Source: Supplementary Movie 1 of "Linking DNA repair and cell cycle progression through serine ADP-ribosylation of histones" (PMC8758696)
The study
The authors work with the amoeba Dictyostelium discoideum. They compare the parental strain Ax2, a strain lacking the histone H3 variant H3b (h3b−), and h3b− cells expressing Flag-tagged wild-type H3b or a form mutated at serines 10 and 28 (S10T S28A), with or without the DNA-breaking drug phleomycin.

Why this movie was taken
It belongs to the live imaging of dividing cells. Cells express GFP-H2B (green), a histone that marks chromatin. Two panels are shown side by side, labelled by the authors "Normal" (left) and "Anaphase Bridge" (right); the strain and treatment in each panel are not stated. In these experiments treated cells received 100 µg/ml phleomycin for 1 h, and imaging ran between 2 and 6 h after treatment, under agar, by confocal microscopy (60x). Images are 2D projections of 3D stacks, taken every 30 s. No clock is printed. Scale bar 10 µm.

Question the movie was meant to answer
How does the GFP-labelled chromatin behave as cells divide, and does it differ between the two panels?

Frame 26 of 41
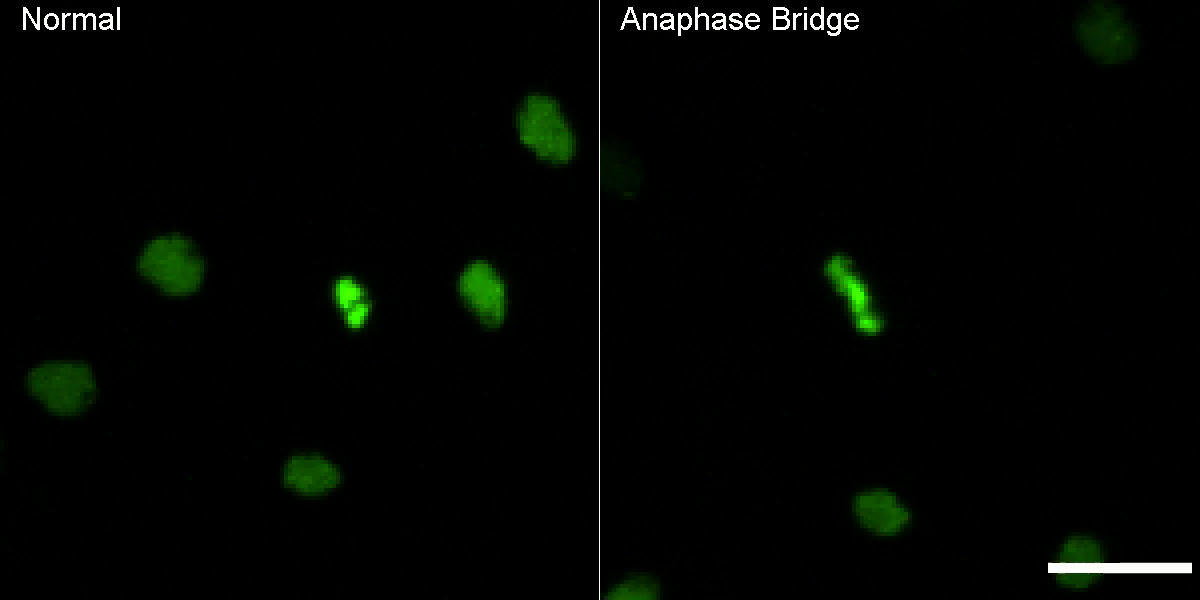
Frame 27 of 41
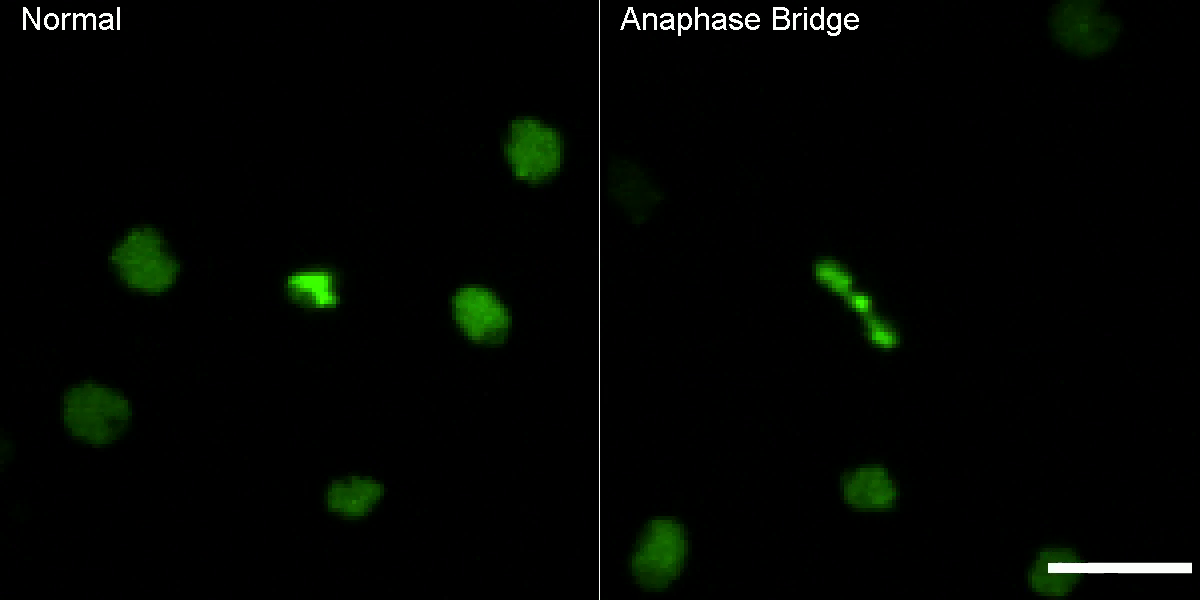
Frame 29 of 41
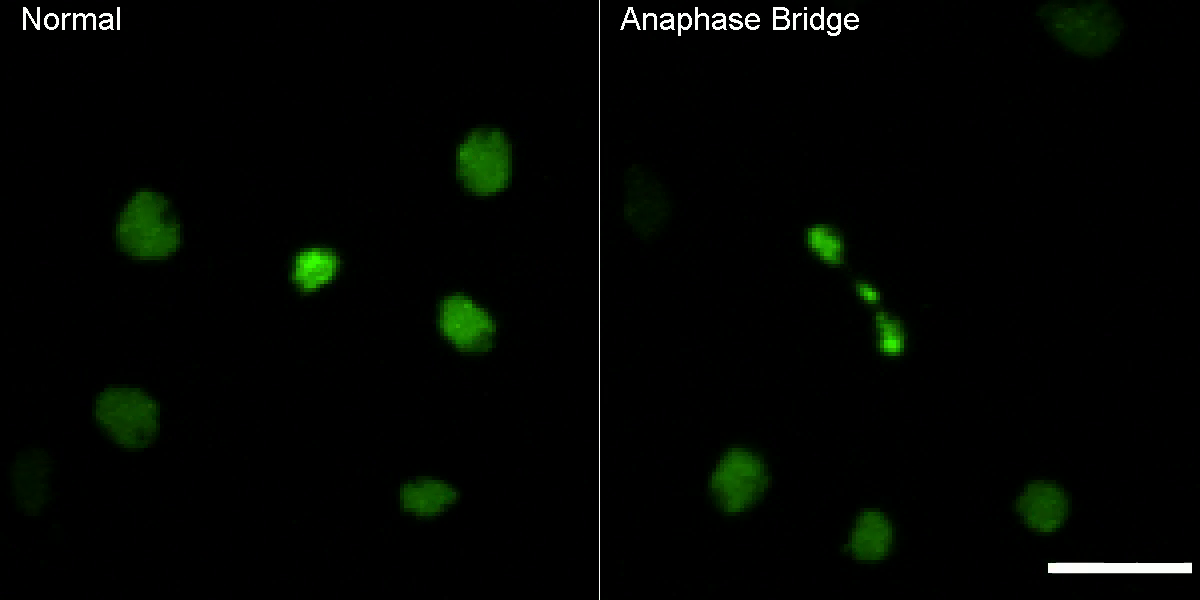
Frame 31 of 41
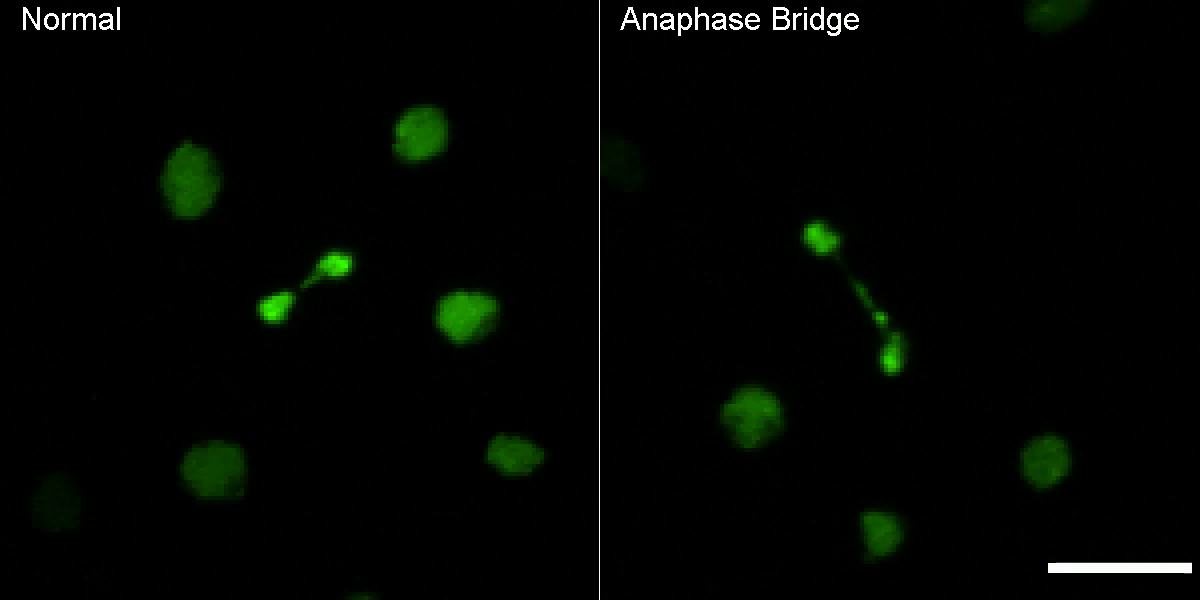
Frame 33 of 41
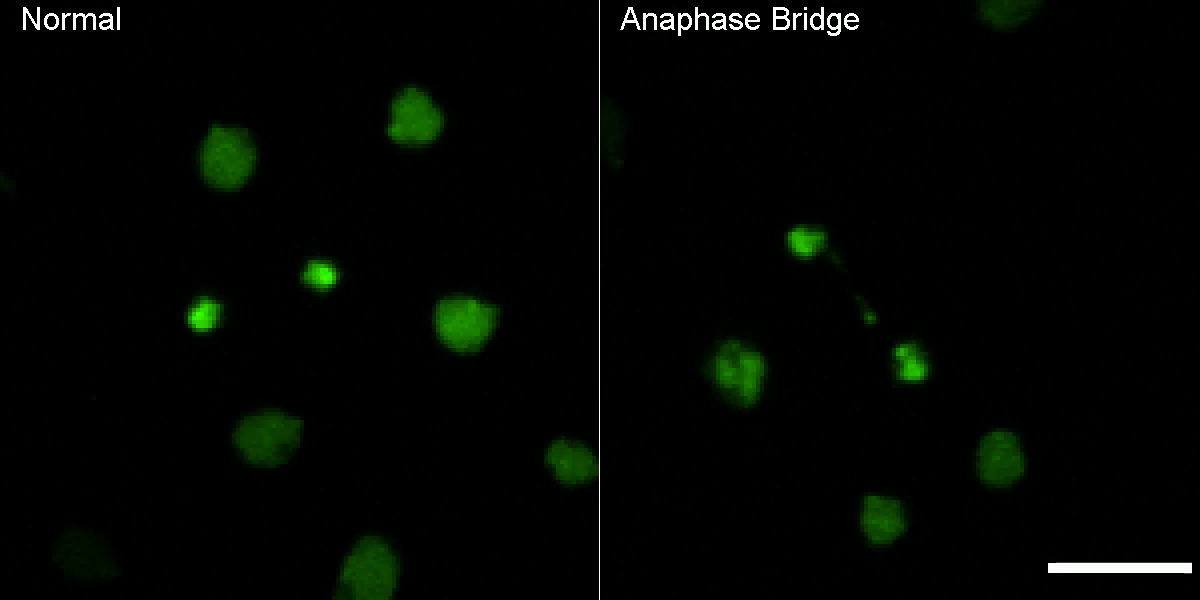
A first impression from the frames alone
The bridged sisters separate almost on the normal schedule; the 33 versus 17 µm contrast is mostly a time offset. Seen: anaphase begins about 5 frames earlier in the bridge cell. With the two cells shifted by 5 frames, separations are about 5 versus 6.5 µm (bridge frame 27, Normal 32), 8 versus 10.5 (29, 34), 9.5 versus 11 (31, 36), 11.5 versus 11.5 (33, 38), 15.5 versus 14.5 (35, 40) and 19 versus 17 (36, 41). The bridge cell lags slightly early, then catches up. Inference: the chromatin link resists spindle elongation only modestly and does not stop the daughters crawling off. Comparing final frames, as the summary does, overstates the difference. One cell per panel, and the projection hides axial movement.

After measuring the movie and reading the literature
An earlier start explains most, not all
In the one bridged and one normal division filmed, most of the final difference in distance between daughter nuclei comes from the bridged cell dividing about two minutes earlier, but the two pairs do not separate on the same schedule, and whether the DNA link resists separation cannot be told from two cells.

The limit comes first. There is one bridged and one normal division, and no other anaphase in the paper's second movie. Whether a DNA link slows separation would need many aligned divisions with spindle and membrane markers, and cannot be tested here.

A cell with a chromatin bridge must pull its chromosome sets apart against a DNA link. The first reader claimed that the link hardly matters and that the larger final distance (33 against 17 µm) mostly reflects an earlier start.

The distances are right to about 0.3 µm. The bridged cell did start earlier, but the offset is four to five frames. Chromatin area at onset matches at four, and separations up to 8 µm are reached 3.5 to 4.2 frames apart. The offset explains 62% of the final gap at four frames and 90% at five. "Mostly a time offset" holds for this pair. The near-perfect agreement depends on choosing five.

"Almost the normal schedule" does not hold. First elongation is alike. The Normal sisters then separate at 3.7 µm/min, pause near 11.4 µm for about 1.5 minutes and resume at 3.8. The bridged sisters go at 2.0 and then 5.5 µm/min with no such pause, and tip-to-tip lengths give the same rates. Without any alignment, the lag between the cells falls from about 4 frames at 7 µm to 2 at 11 µm, then rises to 5.3 beyond 12 µm. A slow and a fast phase cancel out.

The mechanical reading is untested. Gaps in the visible link open at frames 32 to 34, just before the fast phase, so the catch-up says little about crawling against an intact bridge, though a thread too faint to see may persist. Slowing while linked is what a drag would produce. Against that, first elongation is not slowed, and ordinary variation can explain two cells. The late phase looks like crawling: neighbours move at a median of 3 to 4 µm/min, and Normal's pause is near the reported 12 to 14 µm spindle. Against this, the bridged pair's late gain of 21.9 µm exceeds the 95th percentile for neighbouring pairs, so it is unusually large.

The paper scores the percentage of bridged mitoses and shows stills; no separation kinetics appear in Fig. 5, Fig. 6, the text read or the supplement. Bridges are already known to permit spindle elongation, and bridged human daughters to migrate apart. What is left is a caution about unaligned comparisons and one new example.

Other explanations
1. Link acts as a drag, then gives way. For: half the rate while the link is visible, acceleration as it fails. Against: first elongation is not slower (tip length 5.7, 7.3, 9.0, 10.3 µm in bridge 26-29 against 5.0, 7.3, 8.5, 10.7 in Normal 30-33), and acceleration coincides with the expected start of crawling. n = 1. About 30%.
2. Ordinary variation between cells in spindle rate and crawling. For: unrelated neighbour distances change with SD 8-9 µm over 8 frames (overlapping, non-independent windows). Against: the bridge pair exceeds the 95th percentile. About 50%.
3. Tilt or projection altering onset. For: Normal is round at frame 29. Against: area at onset follows the same course in both cells, and wild-type Dictyostelium spindles on a surface stay at one depth. About 10%.
4. Strain or drug difference between panels: not stated, untestable.
5. Segmentation of bridge chromatin: affects bridge frame 27 (3.9 or 5.1 µm) but not the later rates, which agree by centroid and tip-to-tip. About 5%.

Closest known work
Nearest: PMC4718638 (opened at passages), mammalian anaphase bridges, which keep microtubule attachment, rarely break in anaphase, and spindles reach about twice metaphase length. Same: a bridge does not stop elongation. Differs: not Dictyostelium; no onset-aligned sister-separation curve in the passages read.
PMC7347108 (opened at passages): human bridges extend as daughters migrate and extension is needed for breakage. Same: bridged daughters move apart by migration. Differs: interphase and far longer bridges.
PMC3776220 (opened at passages): Dictyostelium spindle elongates to about 12-14 µm. Same: near Normal's 11.4 µm pause. Differs: no bridges.
PMC8469108 (opened at passages): Dictyostelium spindle anomalies; no bridged-sister kinetics in the passages read.
PMC13510849 (opened at passages): Dictyostelium centromere and spindle review; no bridge kinetics in the passages read.
PMC2938479 (opened at passages): yeast chromosome arm stretching and recoil, a different measurement.
Left as new: only the time course of one bridged Dictyostelium division beside one normal one.

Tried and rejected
Choosing alignment by best fit (gives 5): rejected as circular; chromatin length, area and crossing times were used instead and favour 4, which goes against the first reader. Repeated frames as cause of the plateau: rejected, no identical frames and Normal nuclei still move in 35-38. Hidden tilted onset: no support from area at onset. Replication in Movie 2: no division in 21 frames. A second condensing nucleus in the bridge panel shows no anaphase by frame 41. Tip-to-tip threshold 120 at bridge frame 41: segmentation failure, discarded. A published separation rate for bridged Dictyostelium sisters: not found in my searches.

